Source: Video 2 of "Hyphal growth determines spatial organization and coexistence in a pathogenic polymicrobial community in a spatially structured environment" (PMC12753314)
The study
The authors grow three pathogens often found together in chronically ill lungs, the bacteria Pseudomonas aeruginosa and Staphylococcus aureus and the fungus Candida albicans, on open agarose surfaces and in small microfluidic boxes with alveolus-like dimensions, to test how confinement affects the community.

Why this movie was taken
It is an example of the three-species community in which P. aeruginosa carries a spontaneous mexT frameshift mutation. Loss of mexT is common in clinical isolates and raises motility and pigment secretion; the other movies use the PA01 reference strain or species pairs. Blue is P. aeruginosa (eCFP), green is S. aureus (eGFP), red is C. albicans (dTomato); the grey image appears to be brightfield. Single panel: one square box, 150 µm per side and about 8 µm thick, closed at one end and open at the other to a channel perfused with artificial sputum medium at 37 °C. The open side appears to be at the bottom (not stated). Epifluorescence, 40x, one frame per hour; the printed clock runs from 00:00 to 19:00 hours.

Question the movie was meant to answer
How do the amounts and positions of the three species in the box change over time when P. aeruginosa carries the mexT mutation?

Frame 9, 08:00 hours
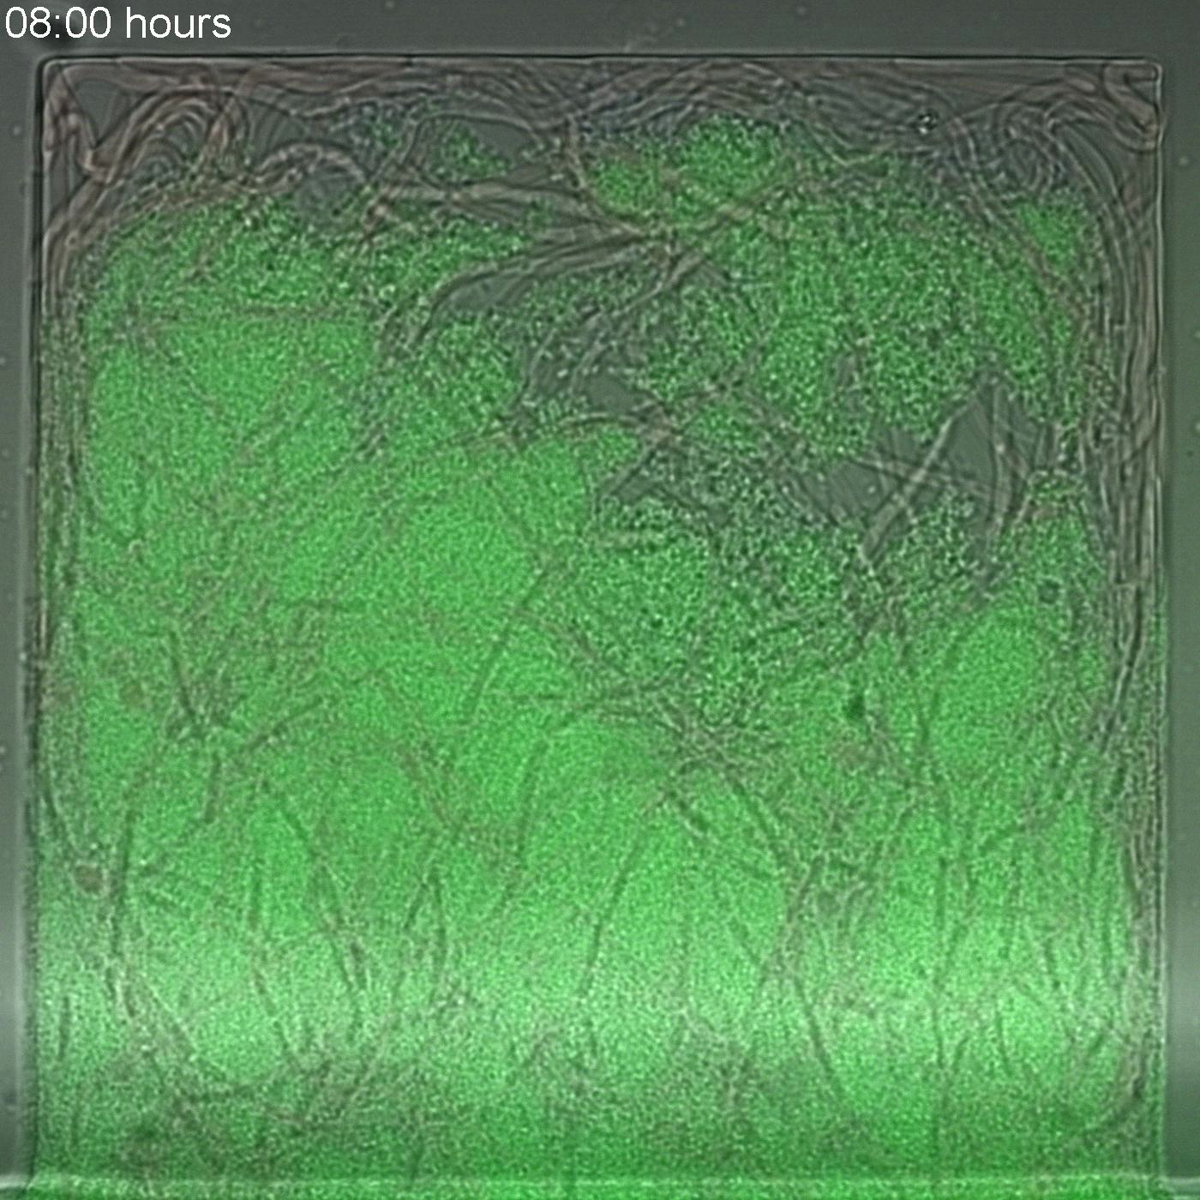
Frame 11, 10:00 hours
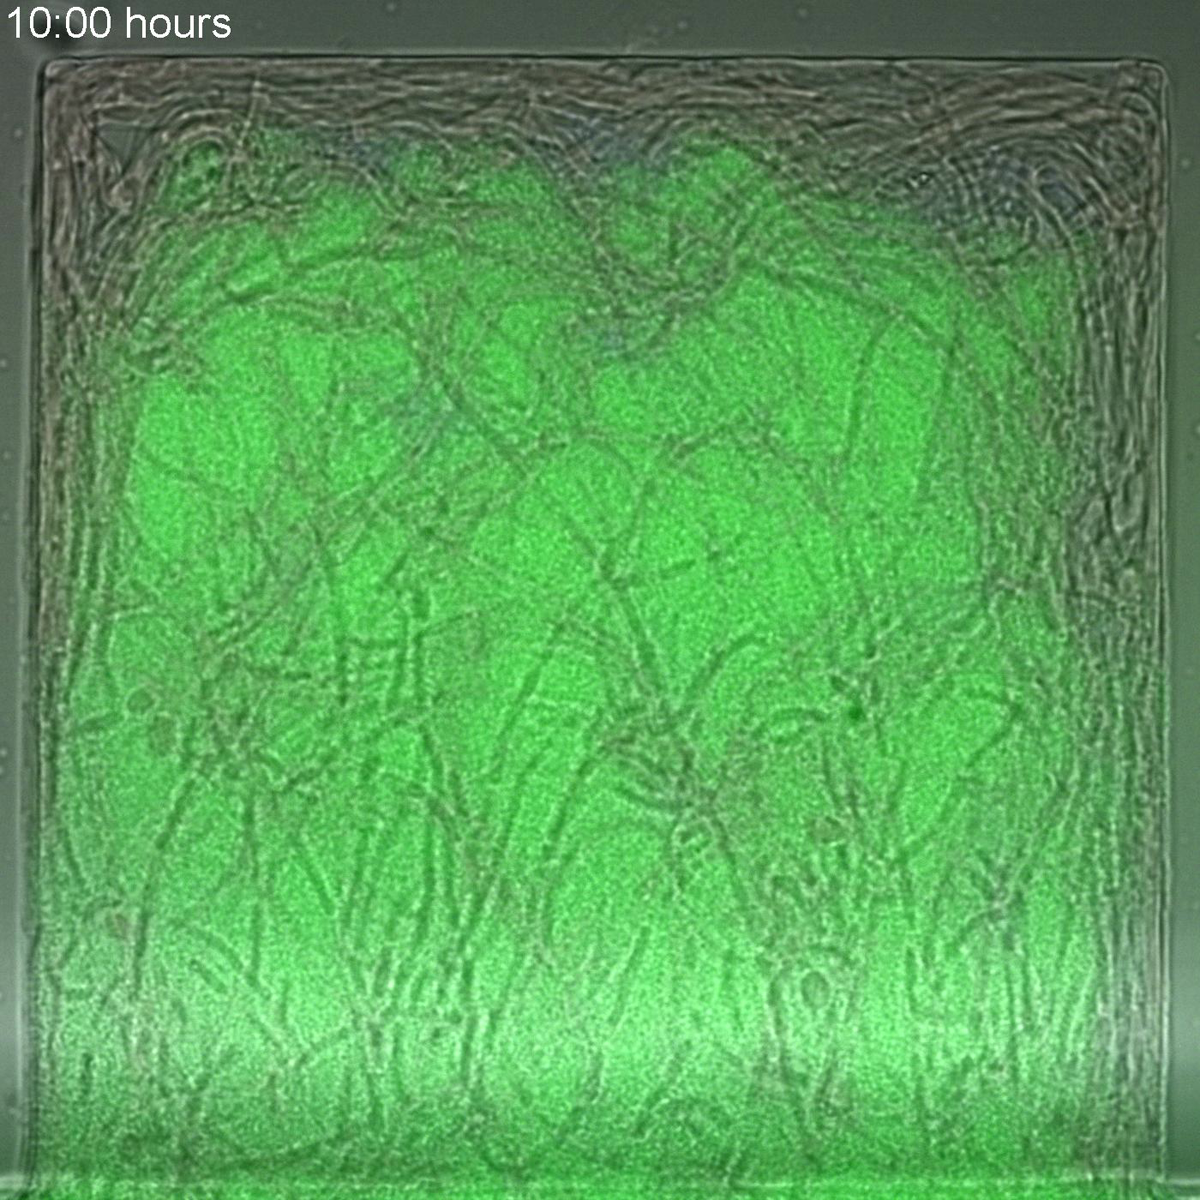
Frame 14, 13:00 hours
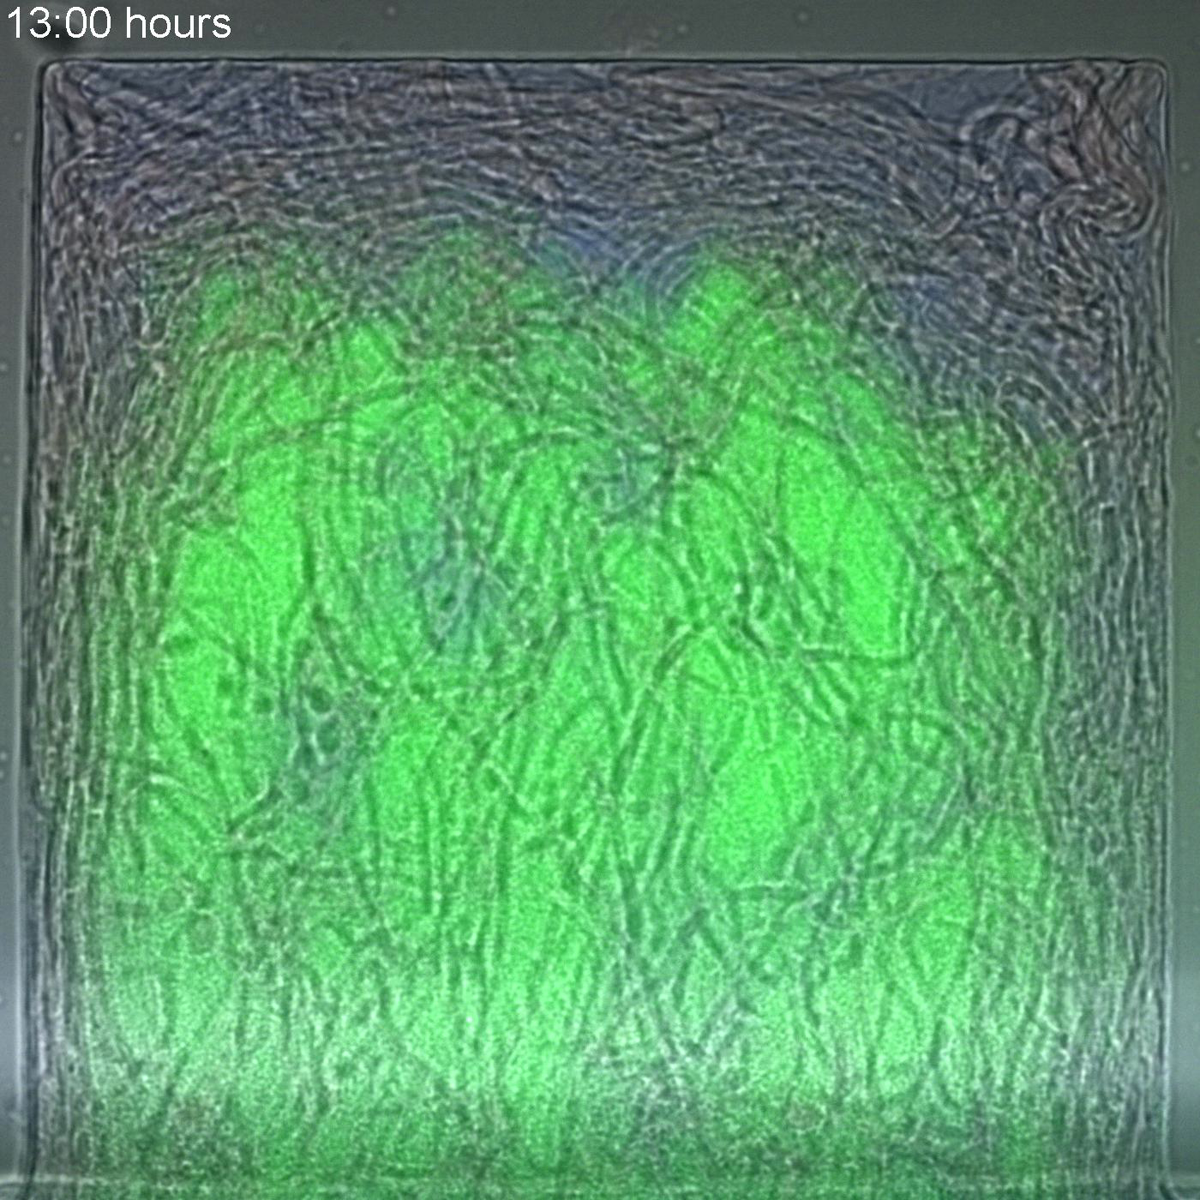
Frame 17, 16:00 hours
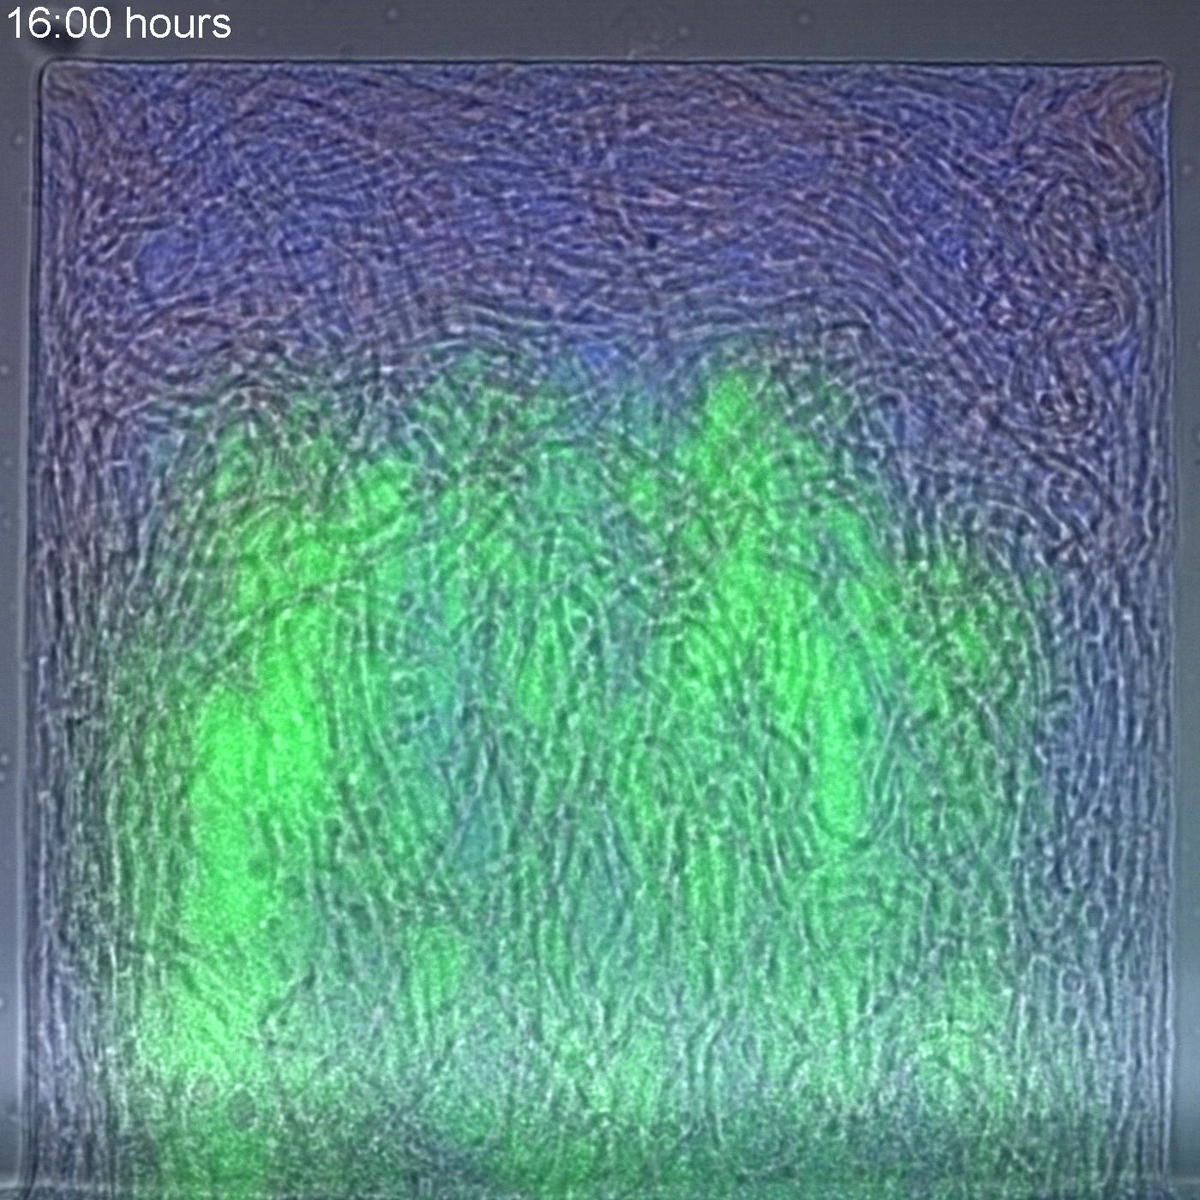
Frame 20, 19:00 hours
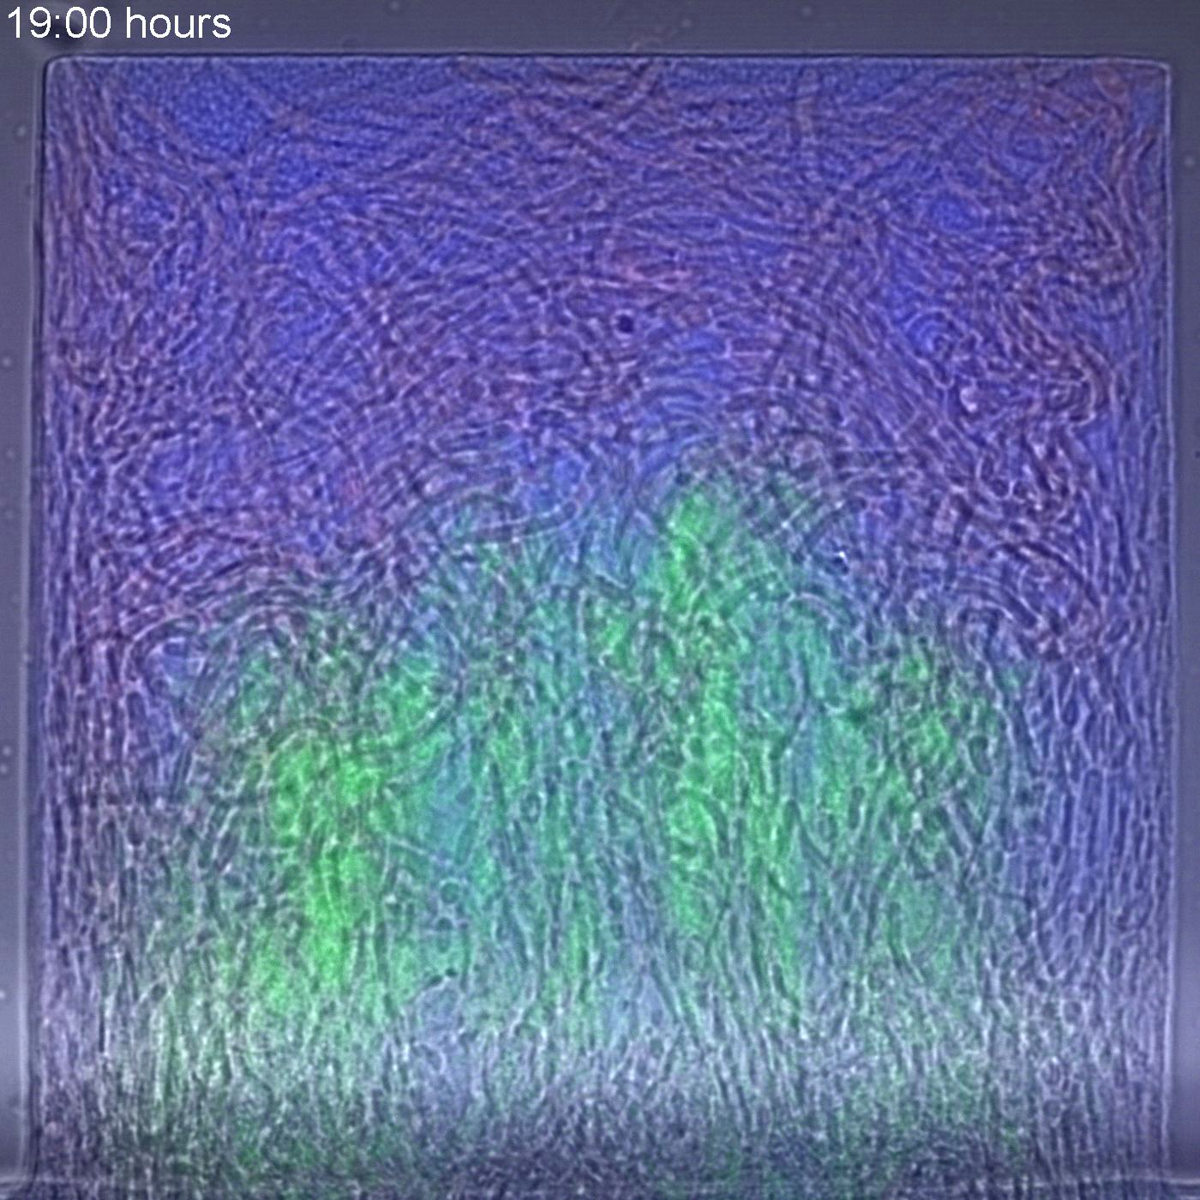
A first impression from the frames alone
The staphylococcal front bulges toward the closed end: flanks retreat faster than the centre, opposite to simple wall drag. Seen: from 10:00 to 19:00 the S. aureus edge becomes a dome. Its central lobes stay nearest the closed wall while both flanks fall back and the side-wall layers widen. Established: if a growing mass were simply pushed out past sticky side walls, the centre would normally lead and the flanks lag. Inference: the partnership may add most of its volume in the closed corners and along the side walls, or invade the staphylococci laterally, so that S. aureus ends as a core inside a sheath. Replacement would then depend on which species lines three walls, not only the back wall. Local eGFP loss at the flanks could mimic this.

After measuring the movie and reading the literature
Staphylococcus is squeezed inward while carried out
In one small box closed on three sides, the Staphylococcus mass became a dome largely because the dense fungus-and-Pseudomonas layer carried it out faster at the flanks than in the middle and pressed inward from both side walls, while material beside those walls slid along instead of sticking.

When Pseudomonas aeruginosa and hyphal Candida albicans replace Staphylococcus aureus in this box, the staphylococci end as a domed core. The dome is real here, but this is one box, and none of the four other opened movies containing S. aureus shows a symmetric dome. From 10:00 to 19:00 the edge retreats about 350 px in the centre, 534 on the left flank and 452 on the right, under three thresholds. The right flank gains its lead before 16:00; afterwards it retreats little faster than the centre.

Two things are missing. The flow was not measured where hyphae are absent (videos 4 and 8), so that hyphae cause it is untested. And the transport test is imperfect: brightfield texture carries the 11:00 front to within 24 px of the 19:00 edge at 10 of 11 points, yet it overshoots the edge in the first four hours and falls short in the last four, at 11 of 11 points each time. These errors partly cancel. At most points they have similar size across the front, so the difference between flank and centre comes mainly from movement; the outermost points also lose extra green late.

The flow measurement itself recovered a known deformation and accepted none of 150 mismatched pairs. Biomass 3-4 um from the side walls moves about as fast as the interior, so ordinary wall drag does not shape this front, though a thinner slow layer is possible. Both side layers move inward in 8 of 8 intervals, by about 1 um per hour. Outflow below the upper left corner exceeds the middle in 8 of 8 intervals, below the upper right only in 4 of 8. This fits volume added along the side walls and in corners, as the first reader inferred, but a rough flux gives the side walls about a quarter, with the closed end dominant. Late on, the left half leaves about twice as fast as the right; pulling by biofilm at the mouth may contribute, since the authors show it can remove box contents.

Inward side flow also appears in 3 of 3 other movies measured, all with hyphal Candida. Without Candida the mexT strain still clears the flanks, so hyphae are not the only way to clear S. aureus from side walls.

The paper already reports the end pattern: Candida takes edges and closed end and displaces bacteria; this box is Fig. 3F, and the average shows rim and core. What is left is kinematic detail: a largely carried front, sliding at the walls and inward pressing. It is a modest refinement of the authors' mechanism.

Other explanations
1. Local eGFP loss at the flanks: as main cause about 0.15. For: late on, the edge runs 26-54 px ahead of the flow at 9 of 11 points and 91-101 px at the two outermost, so the extreme flanks do lose extra green. Against: at the other 9 points the excess is similar at flank and centre.
2. Drag from sticky side walls: about 0.05. Material 2.7-4 um from the wall is not slower than the interior here; in videos 1, 5 and 7 the near-wall speed is equal to or above the centre (16-18 left and 14 right against 9; 22 and 20-21 against 22; 26 and 20-24 against 18 px/h). A thinner drag layer is not excluded.
3. Contents pulled out by biofilm at the mouth: dome cause about 0.15, contributor about 0.35. For: late left half moves nearly rigidly at 62-66 px/h, right at 30-36; SI Fig. 3 shows contents peeled off after 18-20 h. Against: opposite inward flow at both walls from 11:00.
4. Drift: rejected; wall motion is shared by both walls, the flow is opposite-signed.
5. Seeding: Candida began mostly at both side walls in this box (supplied frames), which may favour the symmetric dome; untestable with one box and consistent with 0 of 4 repeats.

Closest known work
Nearest: PMC12753314 (the source, opened): same three-wall fungal rim, S. aureus displaced to the core, explained by hyphae growing along walls. PMC13674858 (opened, passages): simulations of two bacteria in channels with two open ends; invaders in the middle of a lane push residents out; no three-wall sheath and the boundary runs parallel to the walls. Left as new: only the kinematics in one box - mostly carried front, no visible drag at 3-4 um from the wall, inward side flow of about 1 um/h. Three searches covered titles and abstracts of open papers only.

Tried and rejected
Full-resolution flow script returned nothing, redone at half resolution. 2D wall registration useless (correlations 0.24-0.36), replaced by wall line profiles. Flow before frame 12 unusable (44-150 of 380 windows in frames 9-11). Front tracking weak in videos 1 and 5 (green patchy). Symmetric corner-driven outflow: holds left 8 of 8, right only 4 of 8. Flow in videos 4 and 8 not run. Correction to the first version: it quoted only the good 8-hour fit and did not report the early overshoot.

